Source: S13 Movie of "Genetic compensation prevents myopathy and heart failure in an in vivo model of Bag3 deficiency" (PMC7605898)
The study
The authors compare zebrafish embryos carrying a CRISPR/Cas9 deletion in bag3, a co-chaperone gene linked to human heart and muscle disease, with embryos in which bag3 or other genes are knocked down by morpholinos (antisense oligonucleotides injected at the one-cell stage). They assess the structure and function of heart and skeletal muscle.

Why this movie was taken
It belongs to the tests of bag1, another member of the Bag gene family. It shows the heart of a wild-type embryo injected with a splice-blocking bag1 morpholino (MO-bag1, 200 µM in the injection solution); a companion movie shows a bag3 mutant given the same morpholino. Single panel, transmitted light, no fluorescent marker, so colours report no label. The methods say movies were recorded on a Leica DM IL LED microscope. Heart measurements for this experiment were made at 72 hours post fertilization; the caption gives no age for the filmed embryo. No clock or scale bar is visible; frame interval and scale are not given, and about half the frames are duplicates.

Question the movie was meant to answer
How does the heart contract in a wild-type embryo injected with the bag1 morpholino?

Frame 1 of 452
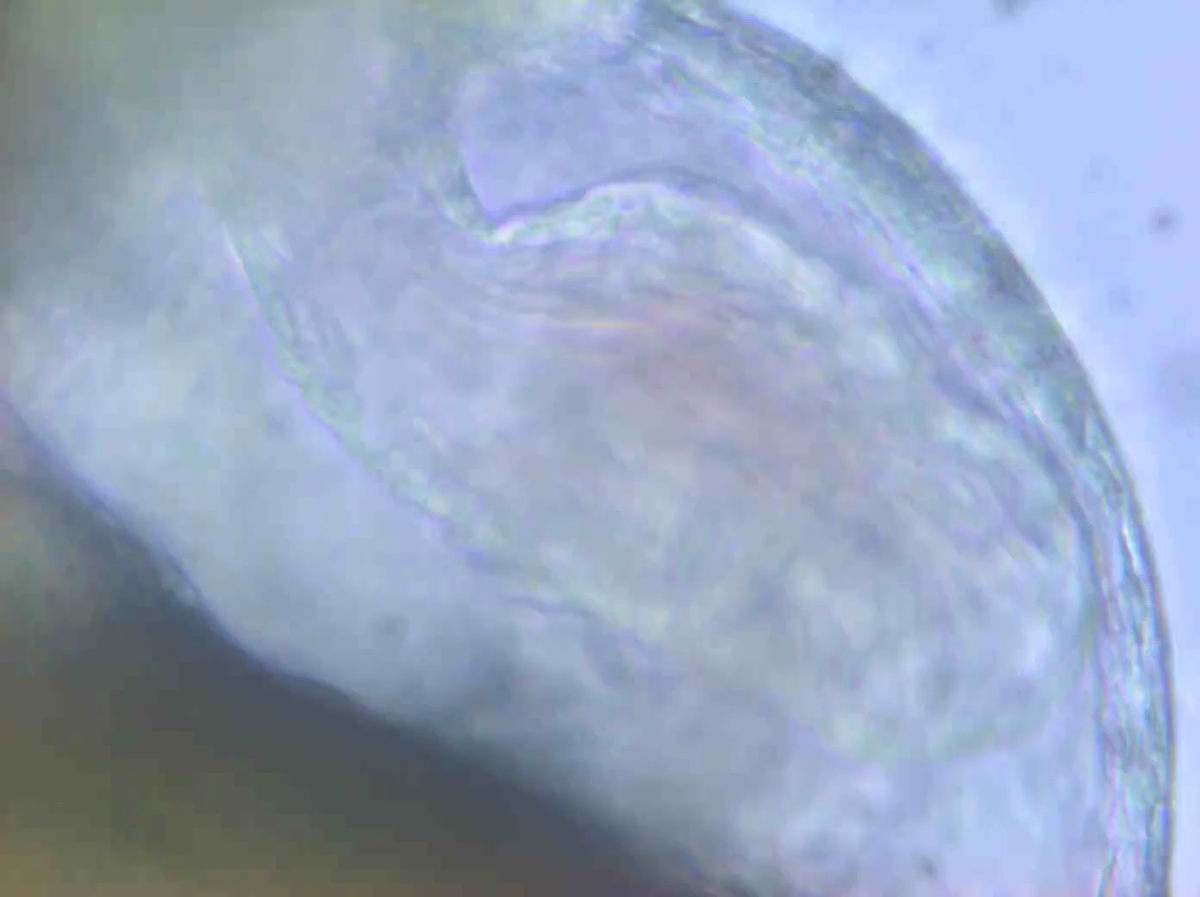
The heart of a living zebrafish embryo hangs in its fluid-filled pericardial cavity, between the opaque yolk and the thin, curved body wall. At this stage it is a looped two-chambered pump: a myocardial layer of cardiomyocytes lined by endocardium. In zebrafish generally, pacemaker cells at the venous inflow start each beat, the impulse crosses the atrium, slows at the atrioventricular canal and then triggers the ventricle, which ejects blood into the outflow tract.

The movie tests whether this cycle runs after bag1 splicing is blocked. Bag proteins are Hsp70 co-chaperones; Bag3 supports turnover of sarcomere proteins in heart muscle (PMC8134551), so a related protein might matter there too. A wild-type background asks what the bag1 morpholino does while bag3 is intact.

Here the myocardium encloses a broad lumen with a faint reddish tint, probably haemoglobin in blood cells, and this blood is smeared into streaks along the chamber's long axis near the notched, narrower end, so it is already moving. The wall is sharp near the notch and blurs toward the rounded far end, either because that end is moving or because a second chamber overlaps it; I cannot yet assign the chambers. A clear zone separates this chamber from the yolk, but without a control I would not call it oedema. One frame cannot establish rhythm or contractile strength.

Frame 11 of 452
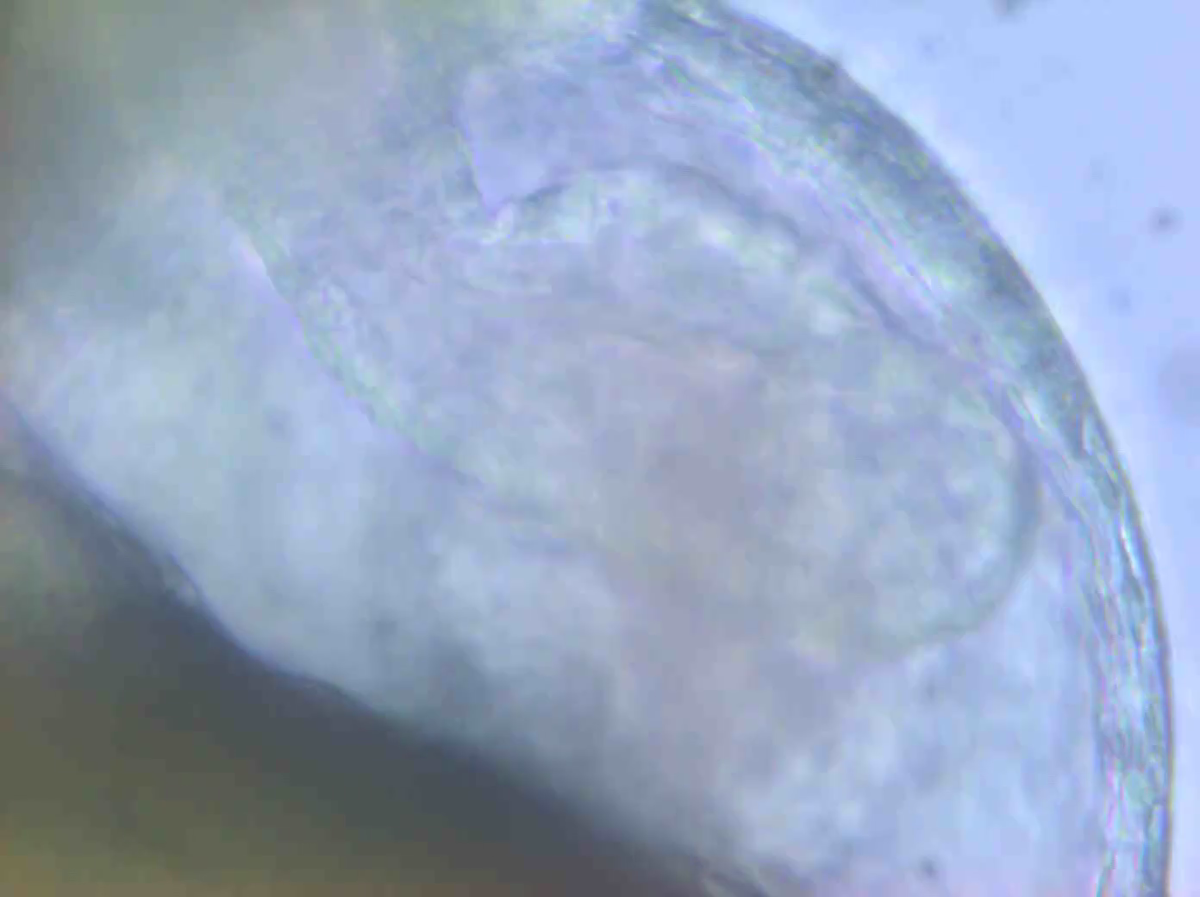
The sharply outlined chamber contracts in this interval, so this heart still beats with the bag1 morpholino on board. Its rounded end draws away from the body wall and the wall facing the yolk moves inward, while yolk and body wall stay still, so the myocardium itself is shortening. The wall also looks thicker and more granular, as expected when cardiomyocytes shorten around a shrinking lumen.

The chamber stays wide through the first frames, becomes smaller in one step by frame 8, then holds that shape. With duplicated frames and no timebase, this step gives no contraction speed.

The reddish tint fades beneath the outer wall and appears deeper, toward the yolk. Probably this chamber is the ventricle in systole, ejecting toward the notched end, while blood enters an atrium lying between it and the yolk. Backflow through the atrioventricular canal could look similar, and I cannot see individual cells moving. A full cycle is needed to judge rhythm and relaxation.

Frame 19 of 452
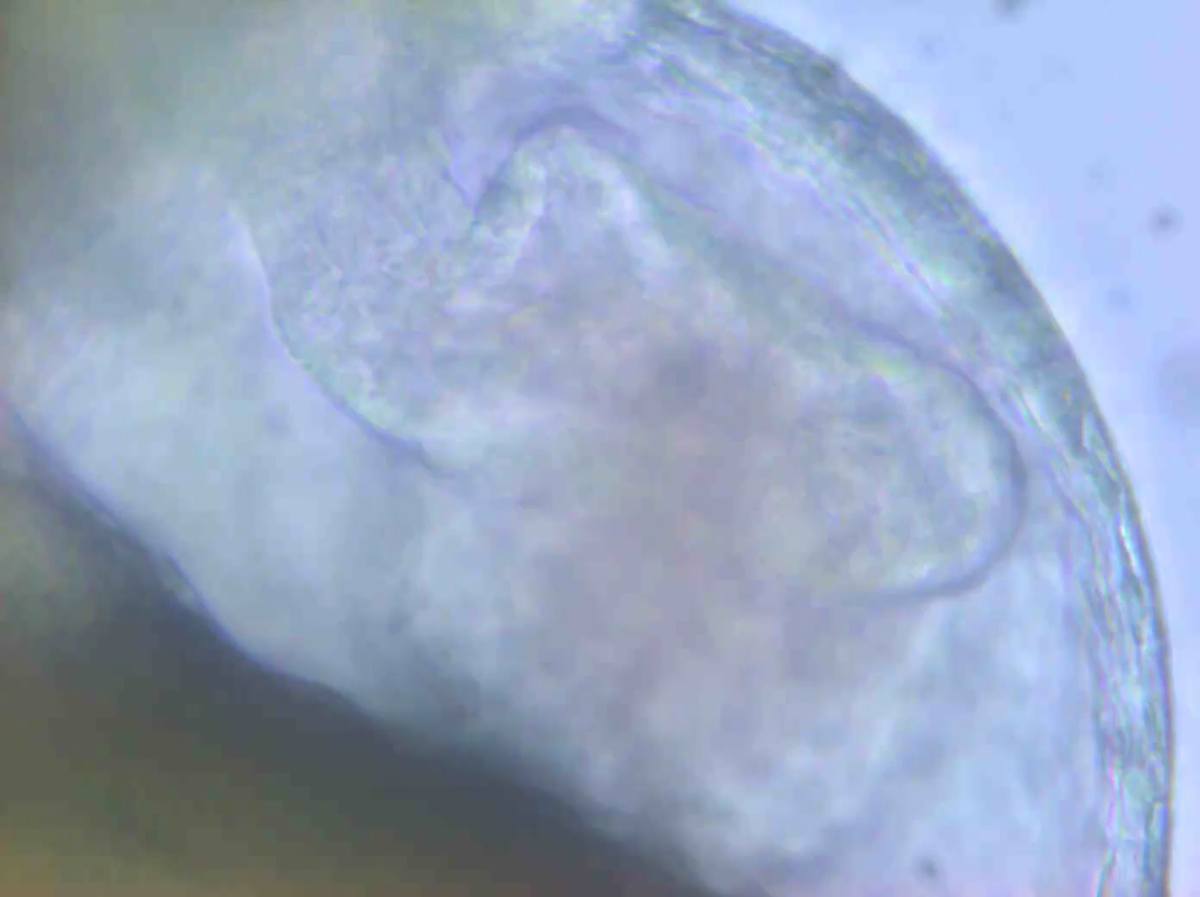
The heart goes further into contraction, but the shortening is now uneven along its length. The rounded end draws in slightly by frame 14 and then holds. At frame 19 the outer myocardial wall sinks away from the body wall along its middle and straightens, and the rounded end narrows. The wall beside the notch instead bulges outward into a dome, and its opposite wall becomes sharply curved. The earlier plateau was therefore not the end of the contraction.

The simplest reading is that cardiomyocytes in the middle and rounded end are still shortening and push blood toward the notched end, which stretches as it fills; this would fit late ventricular ejection. Early relaxation at that end, or a twist of the looped heart, could give the same shape. The reddish tint remains deep and extends toward the yolk, consistent with a filling atrium, though flow direction is not resolved. The chamber has not yet refilled to its starting shape, so relaxation and rhythm remain untested.

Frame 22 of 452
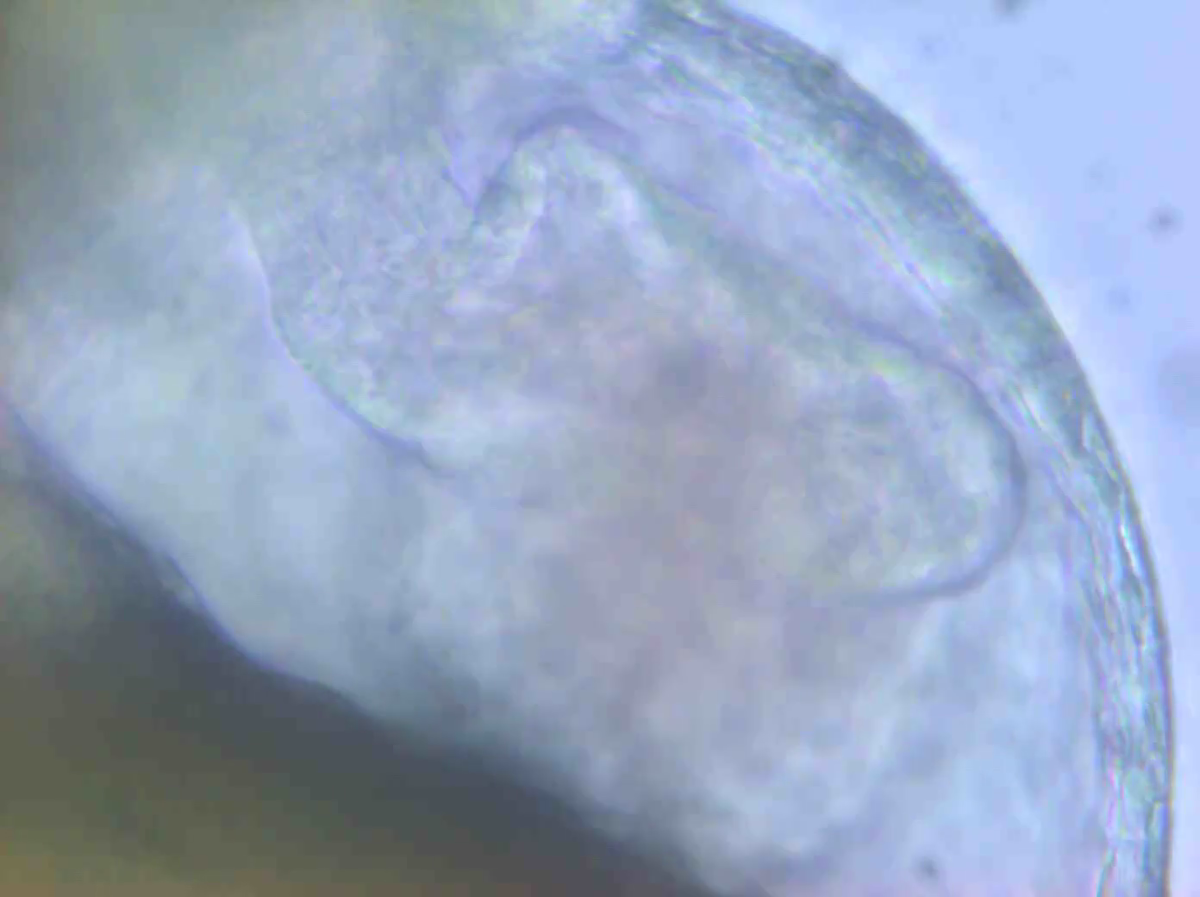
This interval adds no new moment of the beat: the middle of the outer wall stays drawn in, the rounded end stays narrow, the wall beside the notch keeps its dome, and the reddish tint, probably blood, stays deep toward the yolk, because frames 19 to 22 are one image repeated.

Cardiomyocytes that stay shortened at the end of systole would also hold the wall still, but this run cannot show such a pause, so nothing here points to a prolonged contraction or slowed relaxation caused by the bag1 morpholino. The same is true of the earlier holds between steps, including the plateau at frame 11: in this movie each distinct image is shown for six or seven frames. Refilling of this chamber has still not been seen.

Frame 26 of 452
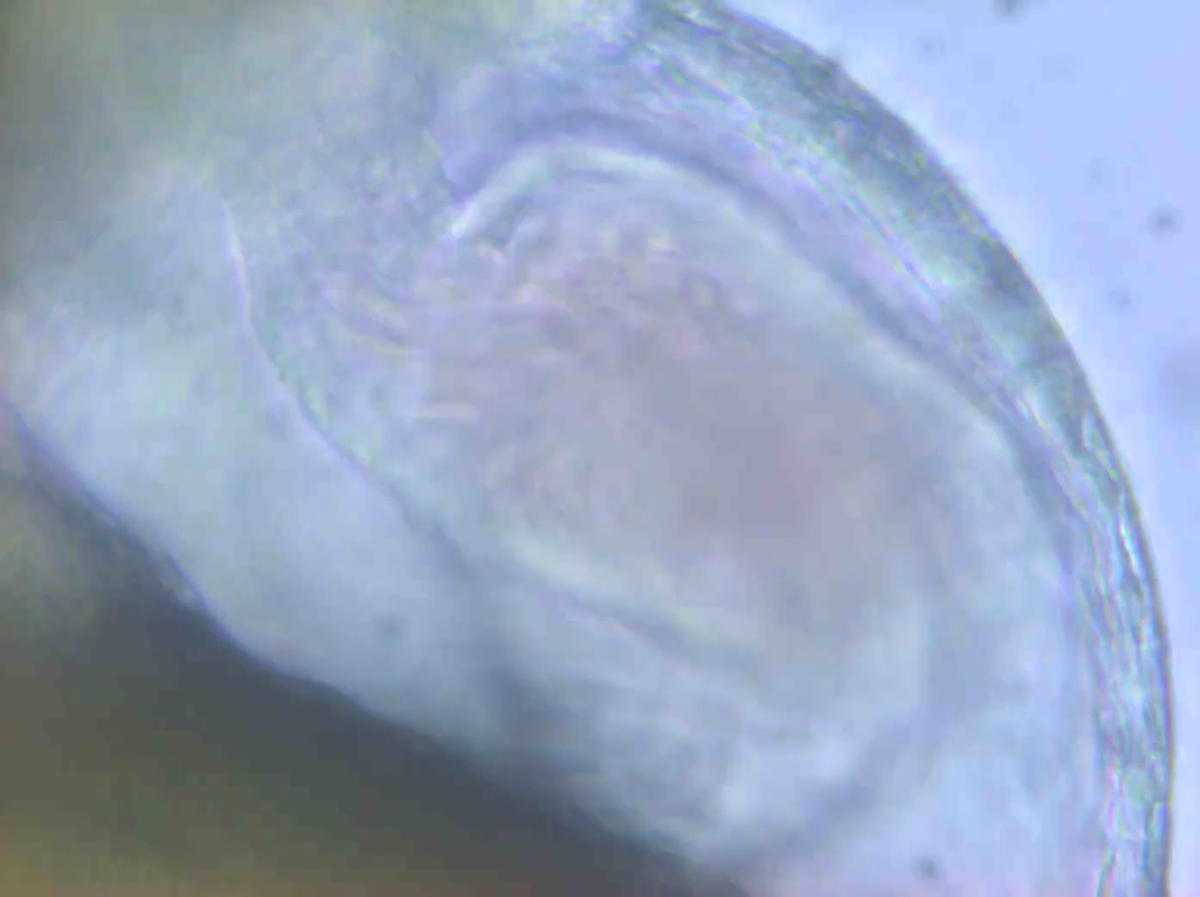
The ventricle relaxes and refills, so the bag1 morpholino has not blocked diastole in this heart. The chamber is unchanged through frame 25. By frame 26 its outer wall has swung back toward the body wall, the dome beside the notch has merged into one smooth arc, and the yolk-side wall encloses a broad lumen again.

The reddish tint now lies inside this lumen, while the region nearer the yolk, where it had pooled, has become paler. Opposite changes in the two places suggest that blood passed from a contracting atrium through the atrioventricular canal, which strengthens the earlier chamber assignment. Elastic recoil of the relaxing myocardium probably helps. Valve motion is not visible, so backflow from the outflow tract cannot be excluded. Short streaks near the notch may be moving blood cells, or compression.

All of this appears in one frame step, after repeated images, so it gives no filling speed. One contraction and refilling do not establish rhythm.

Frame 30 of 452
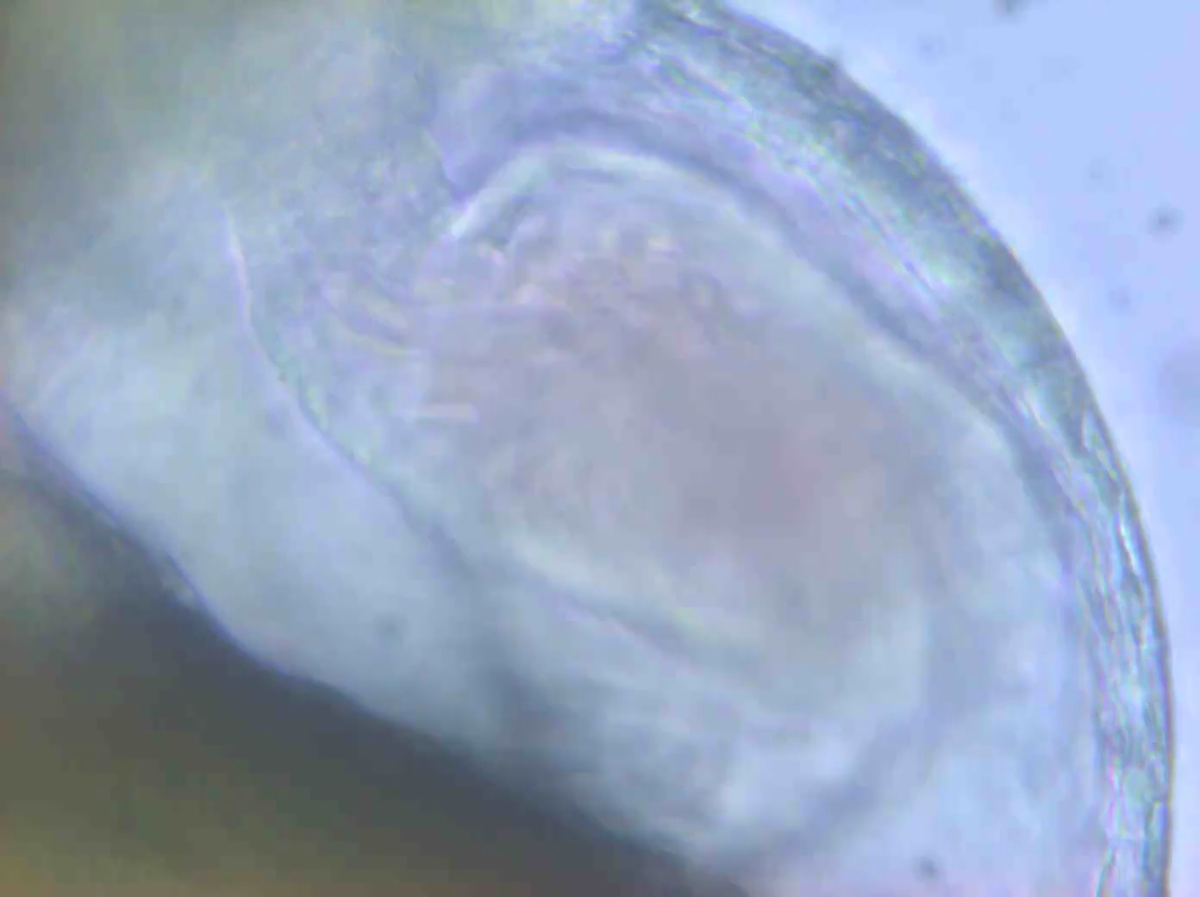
The ventricle is caught partway through refilling, and this interval adds nothing to that: frames 26 to 30 are one image repeated. Its outer wall keeps the smooth arc near the body wall, the reddish tint, probably blood, lies in the lumen, and the wall toward the far end is still blurred, as it would be if that end were expanding while the image was taken.

The short streaks near the notch also keep their exact places and shapes. Blood cells in a circulating heart would shift even while the wall rests, so no real pause is shown here. The fixed streaks fit blood cells smeared by inflow during a single exposure, although one image cannot prove it. The interval therefore gives no evidence that the bag1 morpholino prolongs diastole or slows conduction, and a second contraction is still needed to judge rhythm.

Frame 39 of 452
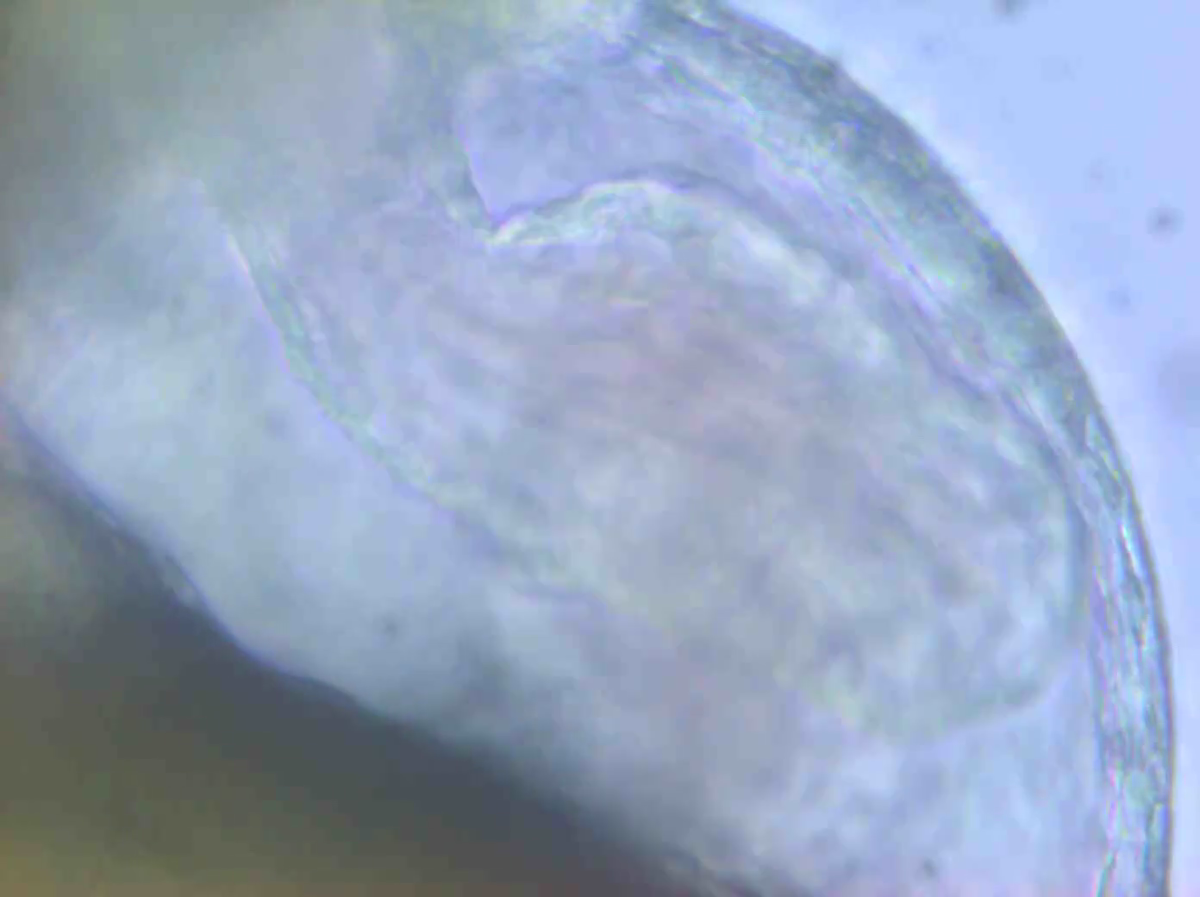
The ventricle finishes filling and then starts a second contraction, so the beat repeats with the bag1 morpholino on board. By frame 33 the rounded end and yolk-side wall have moved outward to their widest position so far. The lumen is now packed with discrete bright grains, almost certainly blood cells, sharp because flow has nearly stopped at end-diastole. The earlier streaks were therefore probably the same cells blurred by inflow. Frames 33 to 37 are one repeated image, so they do not show how long the full state lasts.

By frame 39 the myocardium has shortened: the rounded end and both walls have drawn inward, and the wall beside the notch is thicker. The blood cells smear into streaks along the chamber's long axis, fitting ejection toward the outflow. The reddish tint returns beside the yolk, probably as the relaxing atrium refills, although atrioventricular backflow remains possible. Two contraction onsets show repetition, but without a timebase not rate or regularity.

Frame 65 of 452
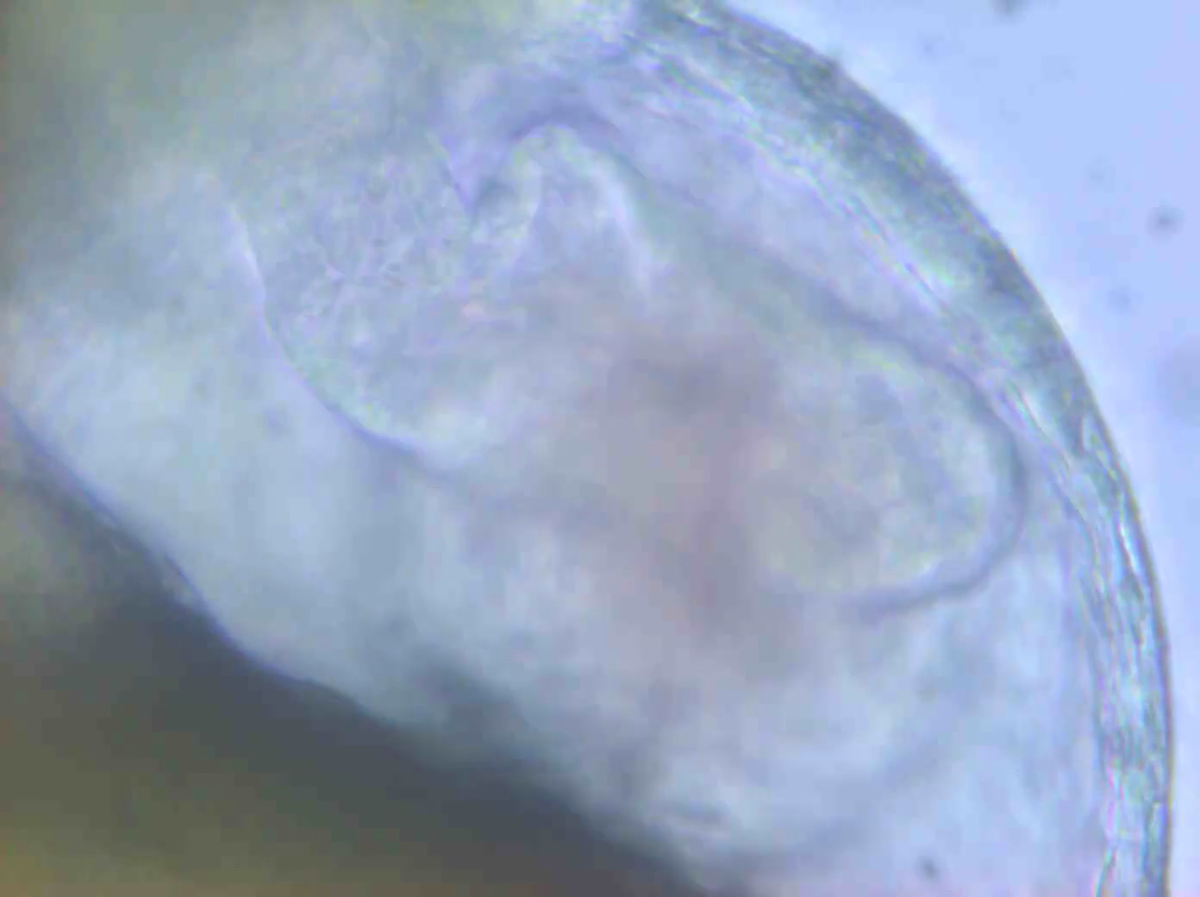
The ventricle carries its second contraction through to the shape it reached in the first, so the bag1 morpholino has not prevented a repeatable, ordered shortening of the myocardium. The rounded end and outer wall draw inward in stages through frame 52. By frame 61 the middle of the outer wall straightens and the wall beside the notch bulges into a dome, and at frame 65 the dome is sharper and the lumen narrower. The dome's return after the rest has shortened favours late ejection pressure, or a twist of the looped heart, over a chance irregularity; early relaxation there remains possible.

As the lumen shrinks, the streaked blood fades and the reddish tint deepens in the middle and toward the yolk through frame 61, probably the atrium refilling behind the ventricle, although backflow would look similar. At frame 65 the yolk-side part has begun to pale while the middle is at its reddest, so the atrium may be starting to contract while the ventricle is still small.

The fine grain beyond the notch keeps the same pattern as at the end of the first contraction, so it is fixed tissue, probably contracted myocardium of the ventricular base or outflow wall, and not flowing blood. The first contraction was already under way at frame 1, so its frame count cannot be compared with this one.

